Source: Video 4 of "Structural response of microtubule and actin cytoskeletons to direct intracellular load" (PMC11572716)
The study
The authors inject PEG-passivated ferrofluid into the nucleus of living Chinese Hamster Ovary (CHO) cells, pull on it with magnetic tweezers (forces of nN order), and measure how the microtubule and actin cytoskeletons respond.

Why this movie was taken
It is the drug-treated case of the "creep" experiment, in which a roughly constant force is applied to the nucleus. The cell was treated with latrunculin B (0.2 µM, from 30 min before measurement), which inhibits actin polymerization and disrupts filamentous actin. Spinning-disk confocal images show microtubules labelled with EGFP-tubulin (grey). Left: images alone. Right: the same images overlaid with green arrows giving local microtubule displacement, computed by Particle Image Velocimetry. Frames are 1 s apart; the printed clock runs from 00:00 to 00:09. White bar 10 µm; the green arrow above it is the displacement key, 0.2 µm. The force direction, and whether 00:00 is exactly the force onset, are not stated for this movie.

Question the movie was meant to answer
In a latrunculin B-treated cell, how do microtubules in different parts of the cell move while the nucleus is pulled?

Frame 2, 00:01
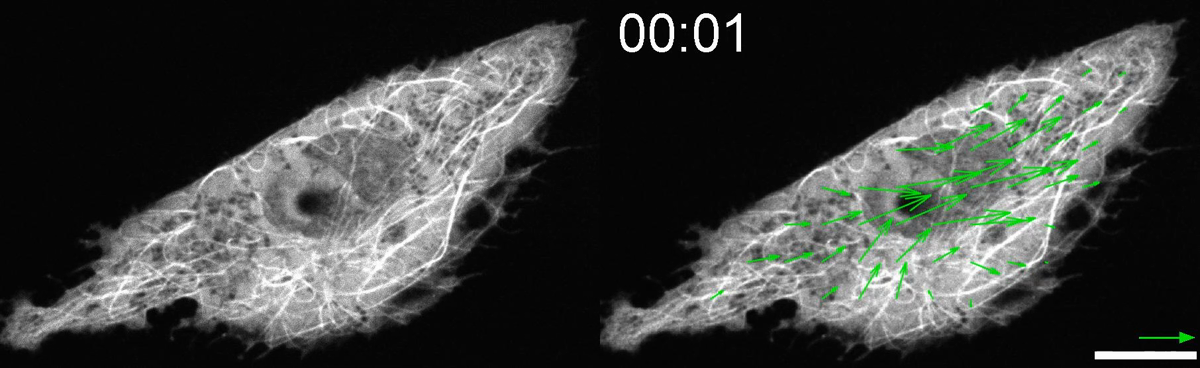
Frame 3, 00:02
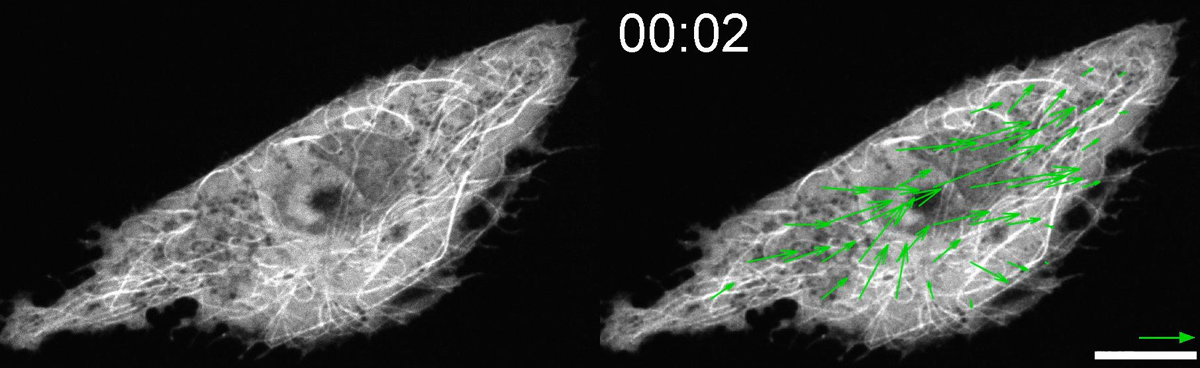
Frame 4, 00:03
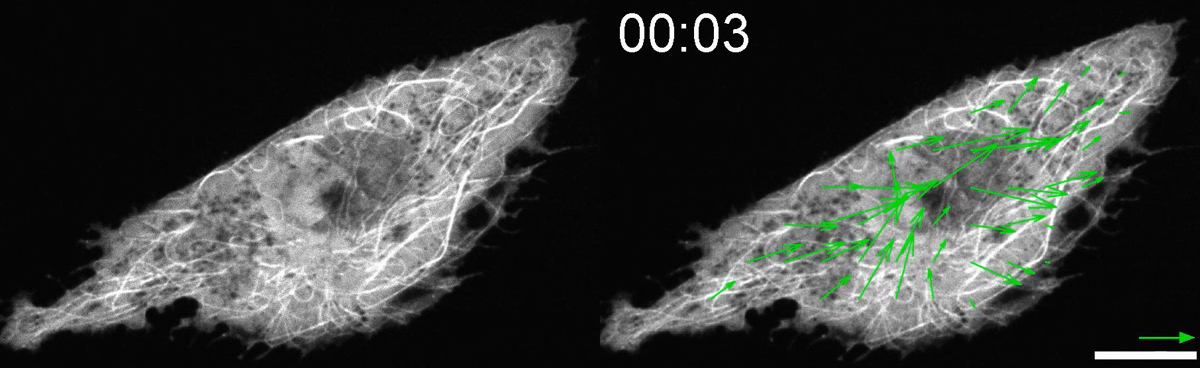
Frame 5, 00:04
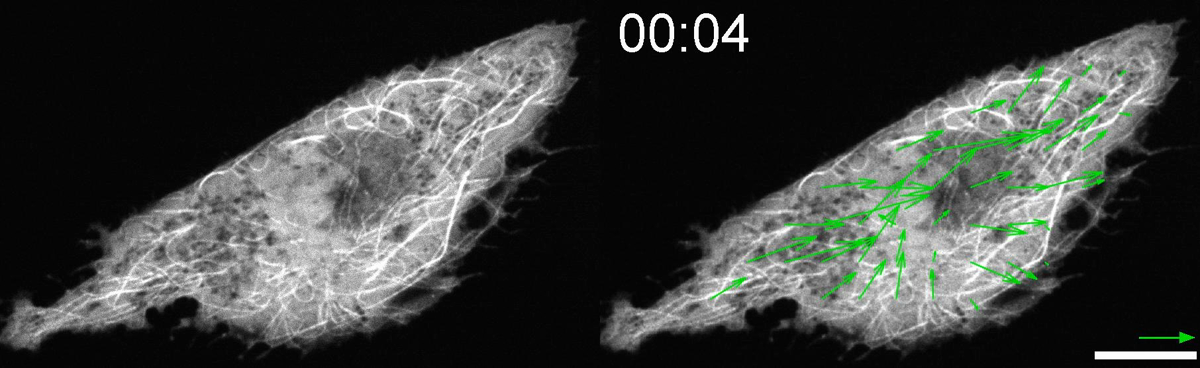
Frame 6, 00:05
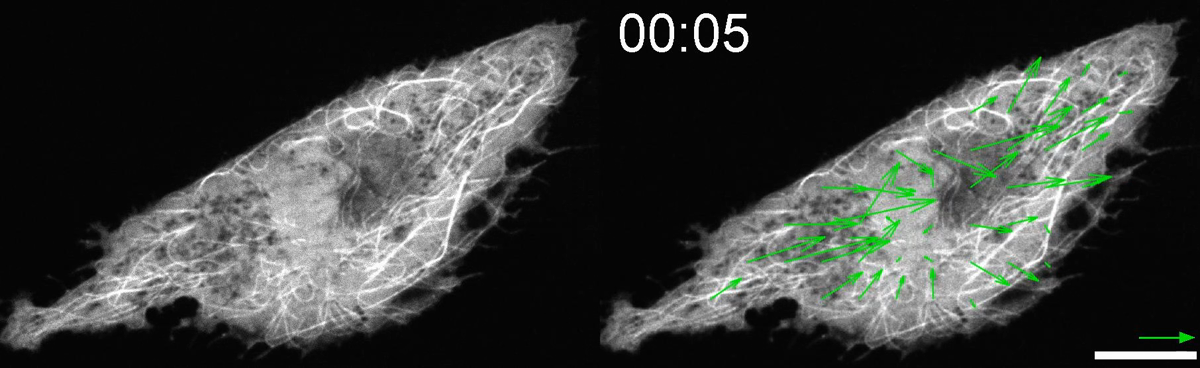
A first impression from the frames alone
Tubulin-bright, organelle-poor wake opens inside the nuclear outline: possible entry of cytosolic tubulin into nuclear space. Seen: a bright crescent opens behind the drop by 00:01, widens, and by 00:04 fills the rear of the former tubulin-poor area. It is nearly featureless, lacks most of the dark organelle-like spots of neighbouring cytoplasm, and those spots stop near the original rear outline. Known: EGFP-tubulin is too large to cross nuclear pores passively. Inference: soluble tubulin may enter through the injection hole or a rupture opened by load, while organelles are filtered out. The main alternative is cytosol flowing into a deep dent, or over a tilting nucleus, ahead of organelles. The front of the nucleus staying dim favours that alternative, or a chromatin barrier.

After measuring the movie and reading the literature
Bright wake behind pulled nucleus probably a dent
In 2 of 2 cells filmed with labelled tubulin, pulling a magnetic drop inside the nucleus opens a bright zone behind it; in the one cell followed after release the zone fades, which fits fluid filling a dent or gap outside the nucleus better than tubulin flooding in, although no membrane marker tested this.

What is untested comes first. No membrane, lamina, DNA or z data exist here, so where the bright fluid lies relative to the envelope is inferred.

What is seen is clear. When the drop inside the nucleus of this latrunculin-treated cell is pulled, a bright, nearly featureless zone opens behind it. The strip the drop had occupied rises from 19 to 137 grey levels in one second and to 196 by the end. The bright zone reaches about 58 µm² while the tubulin-dim area in this plane falls from 107 to 47 µm². By the last frames it holds about a tenth of the dark spots of rear cytoplasm. Drift, bleaching and display changes are too small to explain it. An untreated cell shows the same patch, making 2 of 2 testable cells, so latrunculin is not required.

The suggested entry of tubulin into the nucleus is not supported. The front nucleus does not brighten, and its border with the wake stays 0.12-0.31 µm wide. In the only cell followed after release, the patch falls from 15.9 µm² to nothing within about 30 s, and its peak from 1.48 to 1.14 times cytosol. Reversal in the latrunculin cell is untested.

The best-supported account, at about 75%, is mechanical: the moving nucleus leaves a dent or gap, perhaps by lifting, and organelle-poor cytosol fills it. Cytoplasm-like material already lay inside the nuclear outline in both cells. The crescent starts beside the drop and the rear rim brightens later, which suggests opening from above or below.

Some results point the other way. Nucleoplasm in the untreated cell rises from about 0.51 to 0.60 of cytosol and ends at 0.55, so a small leak is possible, although defocus could give the same rise. The patch fades slowly and largely in place, so dispersal is possible too. A torn envelope with a chromatin-free pocket would also keep a sharp border. The nearest opened paper reports deep, mostly rupture-free dents around microposts, but says rapid deformation often ruptures nuclei.

The source shows the patch inside its drawn nuclear outline in Fig. 1b, without comment in the text I read, and reports deformation of several percent in axial length. Plane area and axial length differ, so this is no contradiction. What remains new is small: an inside-pulled nucleus leaves a bright wake in 2 of 2 cells, fading in 1 of 1.

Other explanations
1. Soluble tubulin entering the nucleoplasm through the injection hole or a rupture: about 12%. For: starts beside the drop, organelle-poor, nuclei were punctured (1 h recovery), small nucleoplasmic rise in Video 1 (0.51 to 0.60). Against: no rise in the main movie, sharp edge, wake as bright as the brightest cytoplasm although chromatin should exclude volume (inference), fading in Video 1.
2. Entry into a chromatin-free pocket of a torn envelope, with chromatin as the barrier: about 10%. For: explains sharp edge, dim front and dim rim. Against: the pocket must largely empty after release; possible filament streaks in the Video 1 patch, not tested. Not excluded.
3. Loss of the drop's optical shadow as the whole account: about 3%. For: the first crescent lies where the drop was. Against: the wake reaches 58 µm² and the rear rim, beyond the drop.
4. Whole-field focus drift, rescaling or bleaching: under 1%. Local defocus of the nucleus is not excluded and is part of the lift/tilt account.
5. Latrunculin as a requirement: contradicted by 1 of 1 untreated cell.

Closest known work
PMC9376816 (opened), nearest: fibroblast nuclei form deep, transient local invaginations at about 2 nN for 4-6 µm, with rupture in about 5%. Same: nN load, large transient dents. Differs: external obstacles, membrane-marked. It also notes that rapid nuclear deformation, even if small, typically causes rupture, which counts against assuming an intact envelope here.
PMC11572716 (source, opened): same cells; patch visible in Fig. 1b, not discussed.
PMC4377574 (abstract only): invadopodia indent the nucleus through microtubule-rich cytoplasm.
PMC4962089 (abstract only): nuclear rupture intermingles nuclear and cytoplasmic components, the reporter test for entry.
PMC6451007 (abstract only): tubulin is exported from the nucleus; kinetics not checked.
PMC4426403 (recalled direct-force paper) could not be opened.
Left as new: only that a load from inside the nucleus gives a tubulin-bright, organelle-poor wake in 2 of 2 cells, fading after release in 1 of 1.

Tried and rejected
- Tests of whether the first crescent connects to the earlier bright wedge or to outside cytoplasm were inconclusive: in frame 2 the peak finder picked the rim.
- The automatic dark-nucleus area in Video 1 jumps when the mask splits, so it is not used.
- Video 1 frames 1-11 read about 4-6 µm² from microtubules at the window edge, so growth is counted from f13.
- Fixed rear-rim readings fall after f6 to 132-137, probably as dark spots move in; only f1-f4 are used.
- The nucleoplasm value in Video 1 is a minimum of a median filter, so it may understate local entry.
- Drop fading was considered as evidence of axial motion, but spreading or shape change of the drop would also fade it.
- Searches for ferrofluid or magnetic pulling inside nuclei found nothing relevant beyond the source.

